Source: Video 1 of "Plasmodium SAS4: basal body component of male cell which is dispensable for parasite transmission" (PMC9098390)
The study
In many flagellated cells SAS4 is a conserved protein linked to basal body (centriole) formation. The authors tagged the endogenous gene with GFP in the rodent malaria parasite Plasmodium berghei, followed the protein through the life cycle by live imaging, and also deleted the gene to test its role. Once activated, a male gametocyte replicates its genome three times and makes eight flagellated gametes within about 15 min.

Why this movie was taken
It is part of the basic description of SAS4 early in male gamete formation. It shows a live, purified male gametocyte of the SAS4-GFP line, otherwise unmodified, 1–2 min after activation in ookinete medium. Green is SAS4-GFP; blue is DNA (the nucleus), presumably Hoechst stained. Single panel, widefield fluorescence, 63× objective. The methods give one frame every 5 s for 10 cycles, but this file has 15 frames, so the exact timing is unsure. No clock or scale bar is visible in the frames shown.

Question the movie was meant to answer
Where is SAS4-GFP relative to the nuclear DNA at this stage, and does its distribution change over time?

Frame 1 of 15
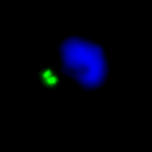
A male Plasmodium gametocyte has to turn one cell into eight flagellated gametes in about 15 minutes. From other work, activation starts three rapid rounds of genome replication within a nuclear envelope that stays intact, while basal bodies arise from a single organizing centre and template axonemes directly in the cytoplasm. This organizing centre spans the envelope: its nuclear side serves the spindles and its cytoplasmic side carries the basal bodies, so each axoneme can be tied to one genome. SAS4 helps build centrioles in other eukaryotes, so the movie asks whether the tagged protein sits at this site and whether it rearranges there in the first minutes.

Here SAS4-GFP is already concentrated in two compact, touching foci, with no comparable signal over the DNA or elsewhere in the cell. They lie beside the nucleus, separated from the stained chromatin by a gap, which fits the cytoplasmic basal-body side, although neither the envelope nor a basal-body marker is shown. The pair probably reflects an organizing centre beginning to divide its basal bodies into two sets, but one lobed structure is equally possible. The DNA forms a single undivided mass with a weakly stained hollow facing roughly toward the foci, perhaps the nucleolus or a chromatin-poor zone.

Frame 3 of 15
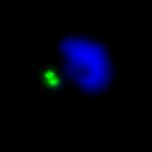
The organizing centre holds SAS4 as a stable pair over these few seconds. Both foci stay compact and side by side, with unchanged spacing, so basal-body sets, if that is what they are, are not yet moving apart. The focus nearer the chromatin now holds a more equal share of the signal, but brightness is rescaled between frames and focus drifts, so I would not read this as protein exchange between them. A stable pair is what a structural basal-body component should give, though slow turnover would look the same.

The chromatin remains one undivided mass around its poorly stained zone, with no SAS4-GFP concentrated over it. A faint DNA strand now leaves the chromatin beside this zone and reaches the lower SAS4 focus, the one nearer the chromatin, where only short wisps showed one frame earlier. It joins the chromatin without a break and is absent at the equally bright outer focus, so GFP bleed-through is unlikely. It probably marks a thin nuclear extension toward the organizing centre; in other work the envelope forms loops beyond the stained DNA, with basal bodies assembling outside them (PMC12092005). Softer edges and a wider GFP halo suggest focus drift, which may exaggerate the strand and makes the broader nucleus no evidence of DNA synthesis.

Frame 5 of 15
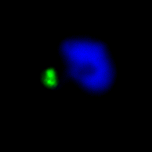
The organizing centre appears to turn against the nucleus, and its SAS4 no longer reads as two simple dots. The pair nearly holds its orientation at first, then in the latest frame lies at a clearly different angle, by a little over 20 degrees, while the chromatin mass barely rotates. The spacing between the main foci stays the same, so this is reorientation rather than separation. The lower focus is now uneven, with a side lobe and weaker SAS4-GFP around it. Perhaps a cluster of closely packed basal bodies is being seen from a new angle; early rearrangement is possible, as is a tilt or focus change, which matters more in widefield.

The main DNA remains undivided around its chromatin-poor zone. The faint DNA strand persists in both frames, running without a break from the chromatin to the edge of the lower focus, so it is not a passing blur. The brighter upper focus still carries no DNA signal, which argues against bleed-through. A thin nuclear extension reaching one side of the organizing centre fits best; organelle DNA lying between the two is less likely but not excluded.

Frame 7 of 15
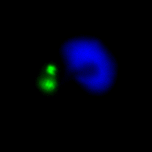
The organizing centre is now splitting its SAS4 into two sets. The foci move apart in each successive frame, nearly doubling their spacing along the side of the nucleus, with only weak SAS4-GFP left between them. Simple rotation into the focal plane should sharpen both foci, but one stays crisp while the other blurs, so they probably separate in depth as well. The turn I described earlier may have been the prelude to this split.

In other work, basal-body sets separate as the first spindle forms. Spindle microtubules sliding inside the nucleus could push them apart through the envelope-spanning link, though no spindle is labelled here. The blurred set still shows two close bright spots, perhaps clustered basal bodies; its wider haze could be defocus or SAS4 dispersal.

The chromatin remains one undivided mass, so this SAS4 separation precedes any visible nuclear division. The thin DNA strand still points from the chromatin to the lower set. It thins and dims in the second frame, but its base stays joined to the chromatin along the same line, so a nuclear extension remains the best reading.

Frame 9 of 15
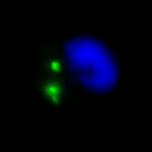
The two SAS4 sets keep moving apart at a nearly even pace, and their spacing grows by about 70% over these two steps. They move in opposite directions along the side of the nucleus while the chromatin shifts little, so this is true separation, as steady sliding by an elongating spindle could produce. The set nearer the chromatin stays compact. The other loses its close pair of spots and shows a weaker SAS4 tail pointing away from its partner. The tail could be basal bodies strung out from the cluster or beginning to separate, but it appears in one frame only, so a tilt or movement during exposure could also explain it.

The faint DNA strand brightens and runs without a break from the chromatin to the nuclear side of the tailed set, and its outer end moves along with that set. Bleed-through should also mark the other bright set, which shows none. A thin nuclear extension tethered to the moving set is therefore likely, and would fit basal bodies linked across the envelope to a spindle pole, though neither envelope nor pole is labelled. The main chromatin remains undivided.

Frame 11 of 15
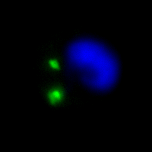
The SAS4 sets keep separating, but no longer evenly: their spacing grows by roughly a quarter, mostly in the first step. The set nearer the chromatin then nearly halts, while its partner keeps moving away and bends slightly toward the nuclear side. A curved path fits a set tethered to the nuclear envelope and pushed around the nucleus by an elongating spindle, though neither is labelled. The slowing may mean this spindle is nearing full length, but it rests on a single step.

The tail I doubted was no single-frame artefact: it becomes a distinct weaker spot, then a lobe beside the main focus. The other set lengthens obliquely. Both sets are therefore probably clusters of several basal bodies changing their arrangement or viewing angle, and new duplication cannot be inferred.

The DNA strand stays joined to the chromatin in both frames, but it dims and its outer end no longer keeps up with the advancing set, swinging closer to the nucleus. If it is a nuclear extension, its visible DNA is being left behind the organizing centre, or its tip is leaving focus. The main chromatin opens into a crescent as its arm nearest the tailed set dims, perhaps through a focus change, but does not divide.

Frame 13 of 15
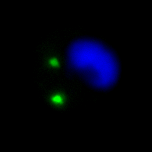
The two SAS4 sets are still moving apart, and their spacing grows by roughly a fifth, at about the same rate as over the previous two steps. The separation has therefore settled at a pace below its early peak rather than stopping, so my suggestion of a spindle at nearly full length was premature. The sets share the movement unevenly. The set farther from the chromatin makes most of the first step; in the second its partner shifts more the opposite way, while the far set still advances a little relative to the nucleus. Uneven drag or anchoring of the two ends could do this, though movement in depth could also shorten individual steps.

The far set draws its side lobe back into one compact, brighter focus, while the near set looks shorter and dimmer. Their shares of the total SAS4-GFP stay almost constant, so tilting or different focal depths explain the change better than SAS4 transfer.

The chromatin remains an undivided crescent, its hollow still facing the widening SAS4 pair. A nuclear spindle could lie in this DNA-poor region, but none is labelled. The DNA strand dims to a broken trace and then almost disappears, leaving a short stub on the chromatin edge; retraction and loss of focus cannot be told apart.

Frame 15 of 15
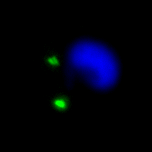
The organizing centre is still driving its SAS4 sets apart as the movie ends. Their spacing grows by nearly another fifth, a little more in the first step than the second, with no sign of a halt. The uneven sharing continues: the far set makes nearly all of the first step, and in the second the near set contributes more once the nucleus's own shift is allowed for. An elongating but unlabelled nuclear spindle remains the likeliest driver.

The near set now shows a faint division into two oblique bars in the last frame, and the far set is slightly elongated. This weakly supports several basal bodies within each set. Other work describes two groups of four at 1–2 min (PMC8789139), though these frames do not allow a count.

The faint DNA finger returns from the chromatin edge, pointing toward the far set. It brightens and thickens over the two frames without growing longer, and stops well short of that set, so it no longer reaches the organizing centre in this focal plane. Its continuity with the nucleus favours a thin nuclear extension over organelle DNA. The main chromatin stays undivided: SAS4 remains focal beside it throughout, splitting before any visible nuclear division.

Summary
The male gametocyte must link eight genomes to eight axonemes in about 15 minutes. From other work, an organizing centre spanning the intact nuclear envelope does this, with spindle poles on its nuclear side and basal bodies on its cytoplasmic side (PMC8789139). The movie shows SAS4-GFP concentrated at one site beside the chromatin, then dividing into two sets. If frames are 5 s apart, which is unsure, it spans about 70 s within the stated 1–2 min after activation. The two foci stayed together through frame 5 (about 0–20 s), where the pair turned. They began to part in frame 6 (about 25 s), separated fastest around frames 7–9, then continued at a lower, fairly steady pace to frame 15 (about 70 s), with spacing about five to six times the starting value. An elongating nuclear spindle, pushing through the envelope-spanning link, is the likeliest driver, but neither is labelled. A faint DNA strand joined the chromatin to the side of the lower set through much of the early and middle movie. The main chromatin remained one mass, opening into a crescent, so SAS4 separated before any visible nuclear division.

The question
SAS4-GFP lies beside the nuclear DNA, never concentrated over it, and its distribution changes from one closely spaced pair to two well-separated sets. The movie answers both parts clearly at this resolution, for this one cell. Frames 1 and 5 show the pair beside the chromatin; frames 9, 11 and 15 show the sets progressively farther apart. Opposite movements while the chromatin shifts much less make simple rotation of the cell an unlikely explanation. The movie only partly answers what the foci are: their position fits basal bodies, but without basal-body, spindle or envelope markers it cannot place SAS4 on the cytoplasmic side. It also does not test SAS4 function.

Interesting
1. Each SAS4 set may have internal structure: the far set has a tail and then a side spot in frames 9–11, and the near set is faintly divided in frame 15. Each may hold several basal bodies, perhaps four, as expansion microscopy shows in other work (PMC8789139). In the same paper's movie of another cell at 3–4 min, one set divides into two, which supports clustering. I am moderately sure of clustering, but not of number. Expansion microscopy with a second basal-body marker could count them.

2. Separation begins after a pause and a turn, and the far set travels about one and a half times as far as the near set relative to the nucleus. Spindle assembly may have to finish first, and the two ends may be anchored unequally. I am fairly sure of the delay in this cell, less sure of the asymmetry because depth is unseen. Fast three-dimensional imaging with labelled tubulin, with and without spindle inhibition, would test this.

3. A faint DNA strand, continuous with the chromatin, runs to the lower set in frames 3–6 and 8–9. It thins in frame 7, lags behind that set from frame 10, nearly vanishes in frame 13 and returns as a shorter finger in frames 14–15. Bleed-through is unlikely because the other bright set carries none. I am fairly sure it is real signal and moderately sure it is a nuclear extension, perhaps toward a spindle pole; organelle DNA is possible, and focus affects its length. Envelope and apicoplast markers with confocal imaging would separate these.

